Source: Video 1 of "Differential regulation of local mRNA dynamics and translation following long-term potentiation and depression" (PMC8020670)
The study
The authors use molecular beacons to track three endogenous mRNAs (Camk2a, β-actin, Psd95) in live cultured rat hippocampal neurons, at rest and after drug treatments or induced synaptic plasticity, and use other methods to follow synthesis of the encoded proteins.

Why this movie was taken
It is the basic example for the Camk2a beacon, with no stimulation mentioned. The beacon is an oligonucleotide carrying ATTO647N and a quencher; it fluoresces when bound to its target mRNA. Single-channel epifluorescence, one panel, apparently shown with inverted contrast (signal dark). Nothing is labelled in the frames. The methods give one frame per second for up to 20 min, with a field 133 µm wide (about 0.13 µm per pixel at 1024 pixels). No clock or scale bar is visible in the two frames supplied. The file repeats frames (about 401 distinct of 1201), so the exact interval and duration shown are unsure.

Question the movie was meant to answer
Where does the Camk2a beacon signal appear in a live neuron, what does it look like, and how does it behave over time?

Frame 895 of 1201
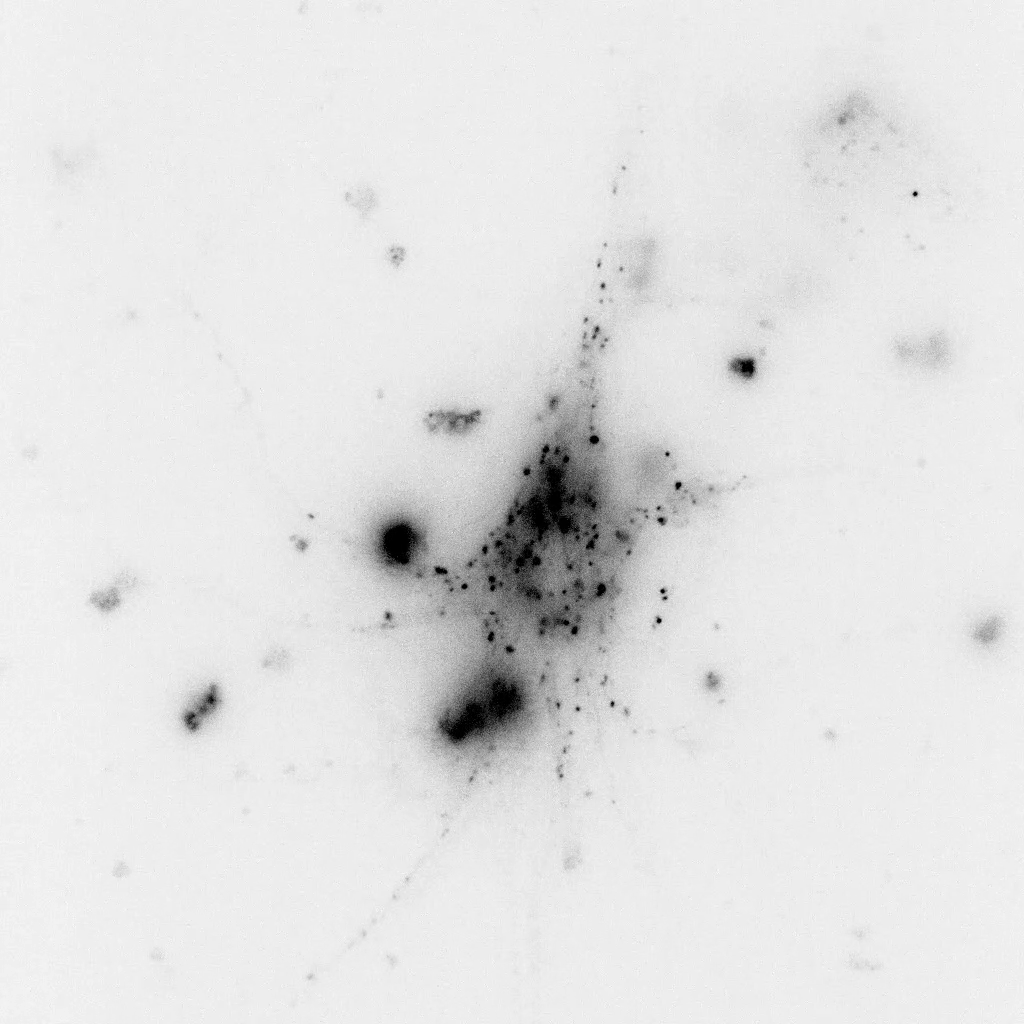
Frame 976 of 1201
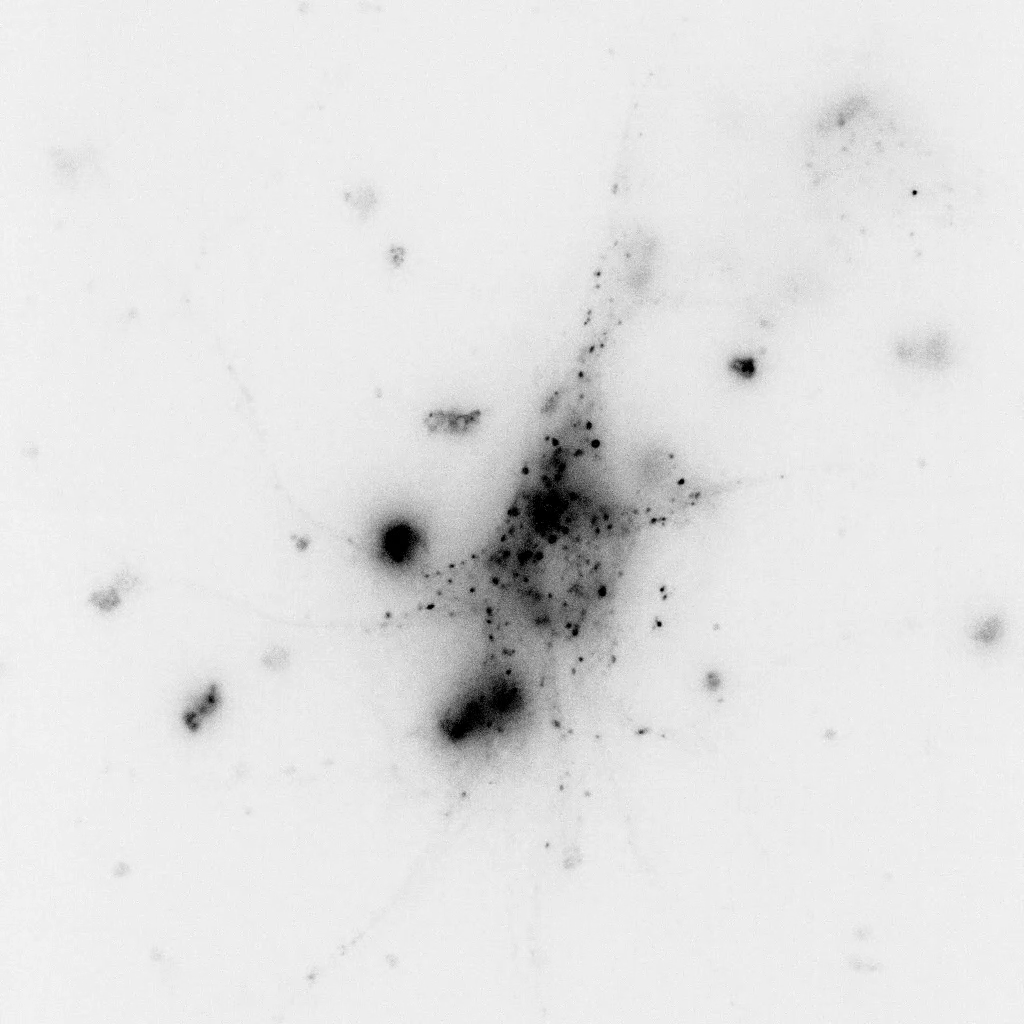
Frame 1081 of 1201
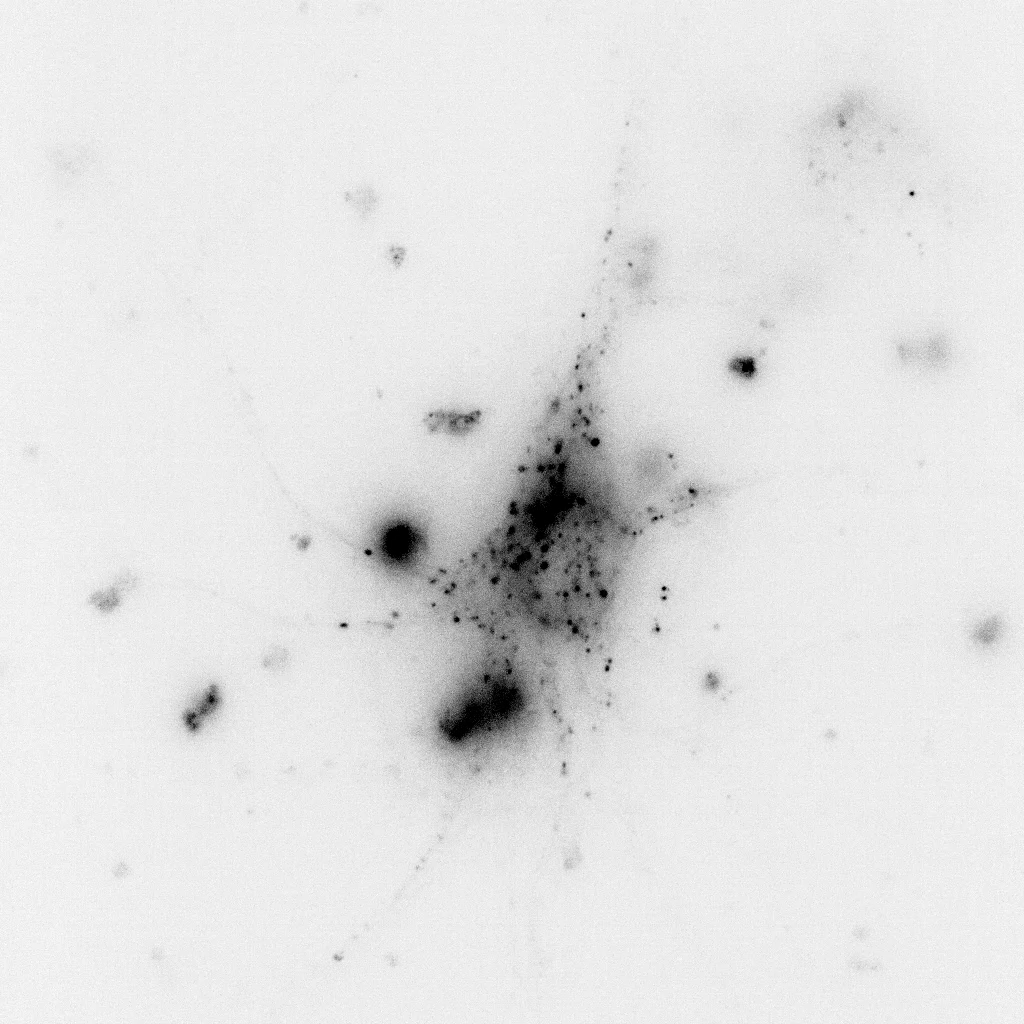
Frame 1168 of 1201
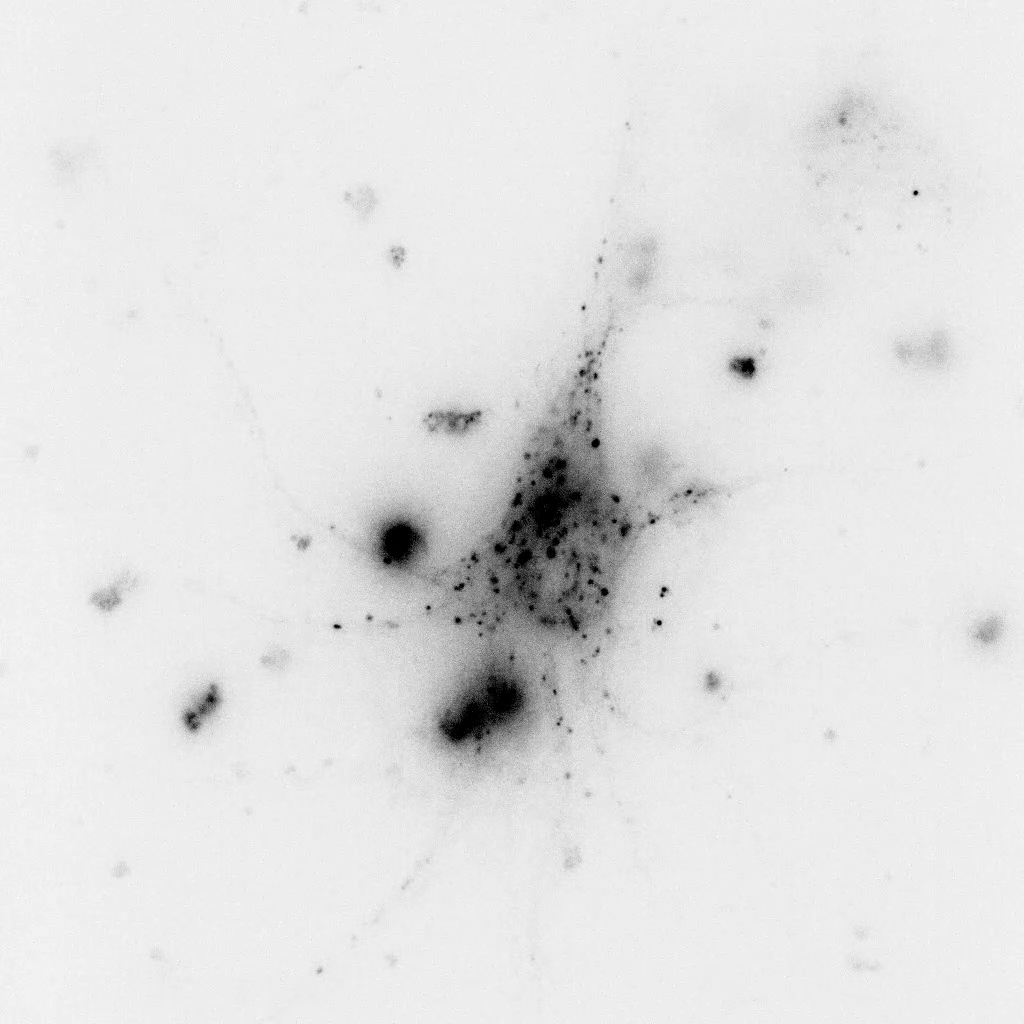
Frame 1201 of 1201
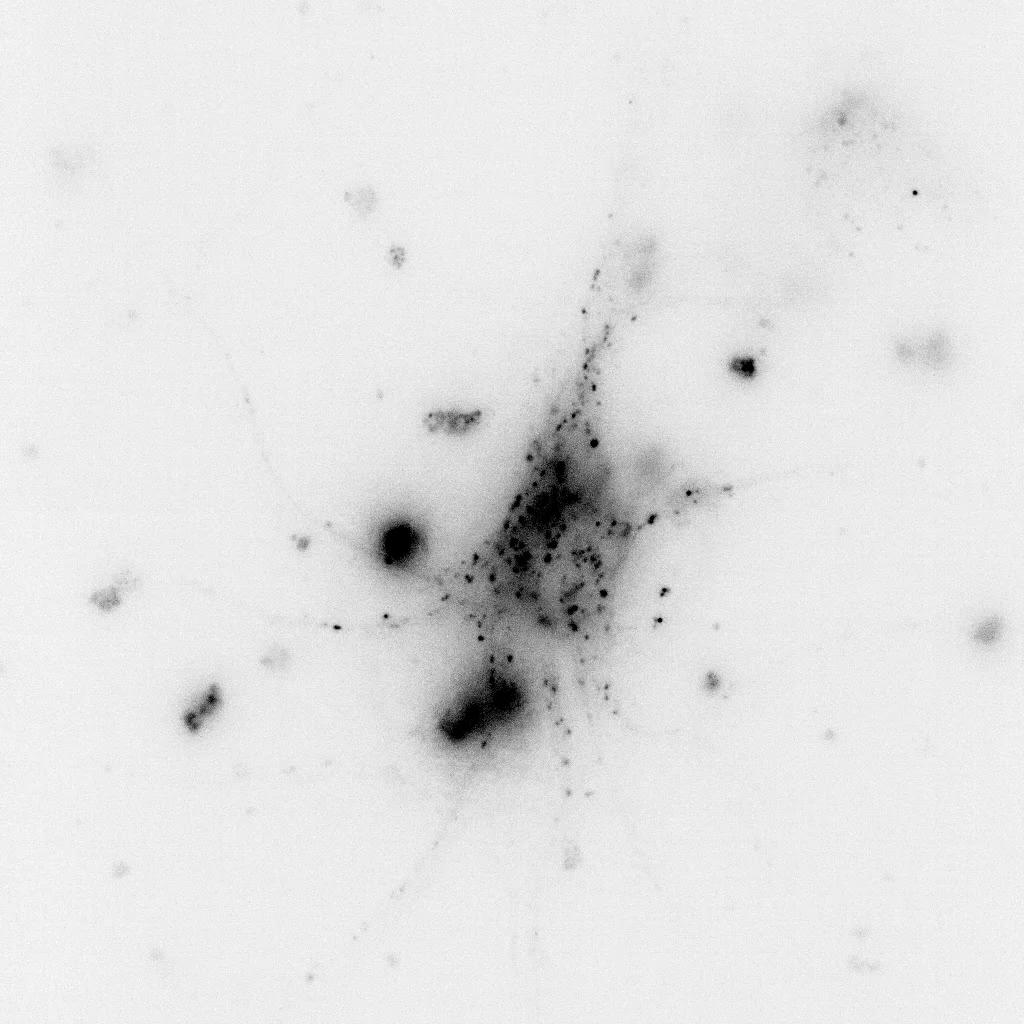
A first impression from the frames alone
An incoming granule and a long-resident one meet at a far docking zone; the resident shifts as the newcomer arrives, and later one withdraws. Seen: a spot sits near the far end of the long process for much of the movie. A runner arrives from the soma after about 25 µm, the resident shifts about 2-3 µm inward around then, and later one spot returns about 17 µm toward the soma while the other stays. Inference: this could be an exchange event in which arrival disturbs the resident's tether, brief sharing of one organelle or microtubule, or mere coincidence. Because the spots look alike, the withdrawn one may be the old resident, which would make this a turnover of the local mRNA pool.

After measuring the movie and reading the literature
Two roaming RNA spots meet, then separate
A moving Camk2a-beacon spot ran out along a thin nerve-cell process and met one parked far out, and later one of them went back, but in this single event the parked spot had already begun moving while the visitor was about 13 µm away, so nothing shows that the visitor pushed it out or exchanged places with it.

What cannot be tested comes first: without a second label, neither the cause of the movement nor which spot left can be proved, and this is one event in one process.

Fluorescent beacon spots, taken to mark Camk2a mRNA, run along a thin process below the soma. The first reader's description is largely right. A kymograph shows one spot parked near the far end, a second arriving between frames 979 and 1000, the two staying together for about 100 file frames, and one withdrawing about 17 µm. The summed signal of the zone rises and falls accordingly, over a drifting baseline.

The causal reading fails the first reader's own refutation test. The parked spot took its first clear step at frame 988, with the runner 12.9 µm away, and moved 1.2 µm before the gap fell to about 8 µm. The other 2.4 µm came as the gap closed, so a later influence is not excluded. The resident did not need a visitor to move: at frames 490-523 it went 3 µm inward and back with none detected nearby, and the outward jump at 1165 had no approaching runner. One of three large move episodes had a runner upstream.

The coincidence is real but weak. Runners filled the upstream stretch in 7-21% of windows. Across 11 processes in four movies, 11 of 31 departures had a runner in view against 8.1 expected (p = 0.16). The excess leans towards coupling without reaching significance, and the index event does not contribute to it, since its runner was still 16 µm away at the detected onset. Faint spots at 28-30 µm crept inward about 1 µm at the same moment, so a shared local cause stays open.

The simplest account of the parting is that the newcomer left: it roamed while the other stayed within about 1 µm. They overlapped at least six times and looked alike, so a swap remains possible. The remaining spot then jumped back to within about 0.14 µm of the old resting place. That suggests a reusable slot, but the resident had spent 16-32% of its earlier time within 0.15 µm of that place, so chance is a fair explanation.

The source paper (Figs. 1, 2, S1, S2) shows pausing, running and lasting fusion; PMC6639396 shows patrolling with reversible docking. What is left as new is a single temporary meeting. I rate it an ordinary encounter of two roaming granules.

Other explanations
1) Contact disturbs the resident's tether: contradicted at onset by the 13 µm gap (about 4%). An undetected faint particle ahead of the runner, or contact affecting only the later two thirds of the shift, cannot be excluded.
2) Shared local cause (microtubule sliding, contraction, burst of motor activity): faint spots at 28-30.6 µm also drifted inward about 1 µm around 988-1000, while an off-process blob did not shift. Against: the 28.2 µm spot stayed fixed during the 1165 return. About 18%; untested.
3) Exchange or turnover (old resident leaves, newcomer replaces it): at least six overlaps and similar brightness, so not excluded; about 30% for an identity swap, whatever the cause of movement.
4) RNA sharing or fusion: spots separate again and zone flux falls back, so no lasting fusion; small exchange untestable.
5) Beacon-loaded endosomes or lysosomes instead of mRNA granules: untested here; the paper relies on a nontargeting GFP probe.
6) Artefact: no drift or splice at 988-1000. Dimming at 35.8 µm fits position-dependent focus.

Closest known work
PMC6639396 (Rgs4 mRNA live imaging, opened in passages) is nearest: granules patrol dendrites, dock, undock, pause and reverse. Same: bidirectional roaming and reversible docking. Left as new: only a resident-newcomer meeting that ends in separation, once. 
PMC8020670 (source, opened): confined/motile alternation and lasting fusion; differs in that this pair separates. 
PMC5783941 and PMC10946522 (opened in passages): dendritic beta-actin/Arc mRNPs alternate runs and long rests (aging Levy walk), which predicts rests ending without a partner; no merging or collision passage was returned. 
PMC5563073 and PMC6890474: seen in search results only, not opened.

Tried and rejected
Contact at onset: rejected by timing. Stage drift or splice: rejected. Brightness to identify which spot left: rejected, as flux is alike (1635 parked, 1909 at 32 µm, 1430 after return) and depends on focus position. 
Departure tests: the first two versions (39 departures, 13 with a runner, 12.5 expected; 23, 9, 11.0) missed the index event and are discounted. The third (31, 11, 8.1 expected, p = 0.16) finds it and scores it as having no runner within 3-15 µm, because at 985 the runner was still about 16 µm away; a wider window would score it as positive. Main-process counts there were 3 of 6 departures with a runner against 22% at control times, in the direction of coupling, but few. 
Precise-slot idea: weakened by the occupancy check. Centroid checks near bright moving spots were too noisy; only the isolated blob at (392,960) was used.

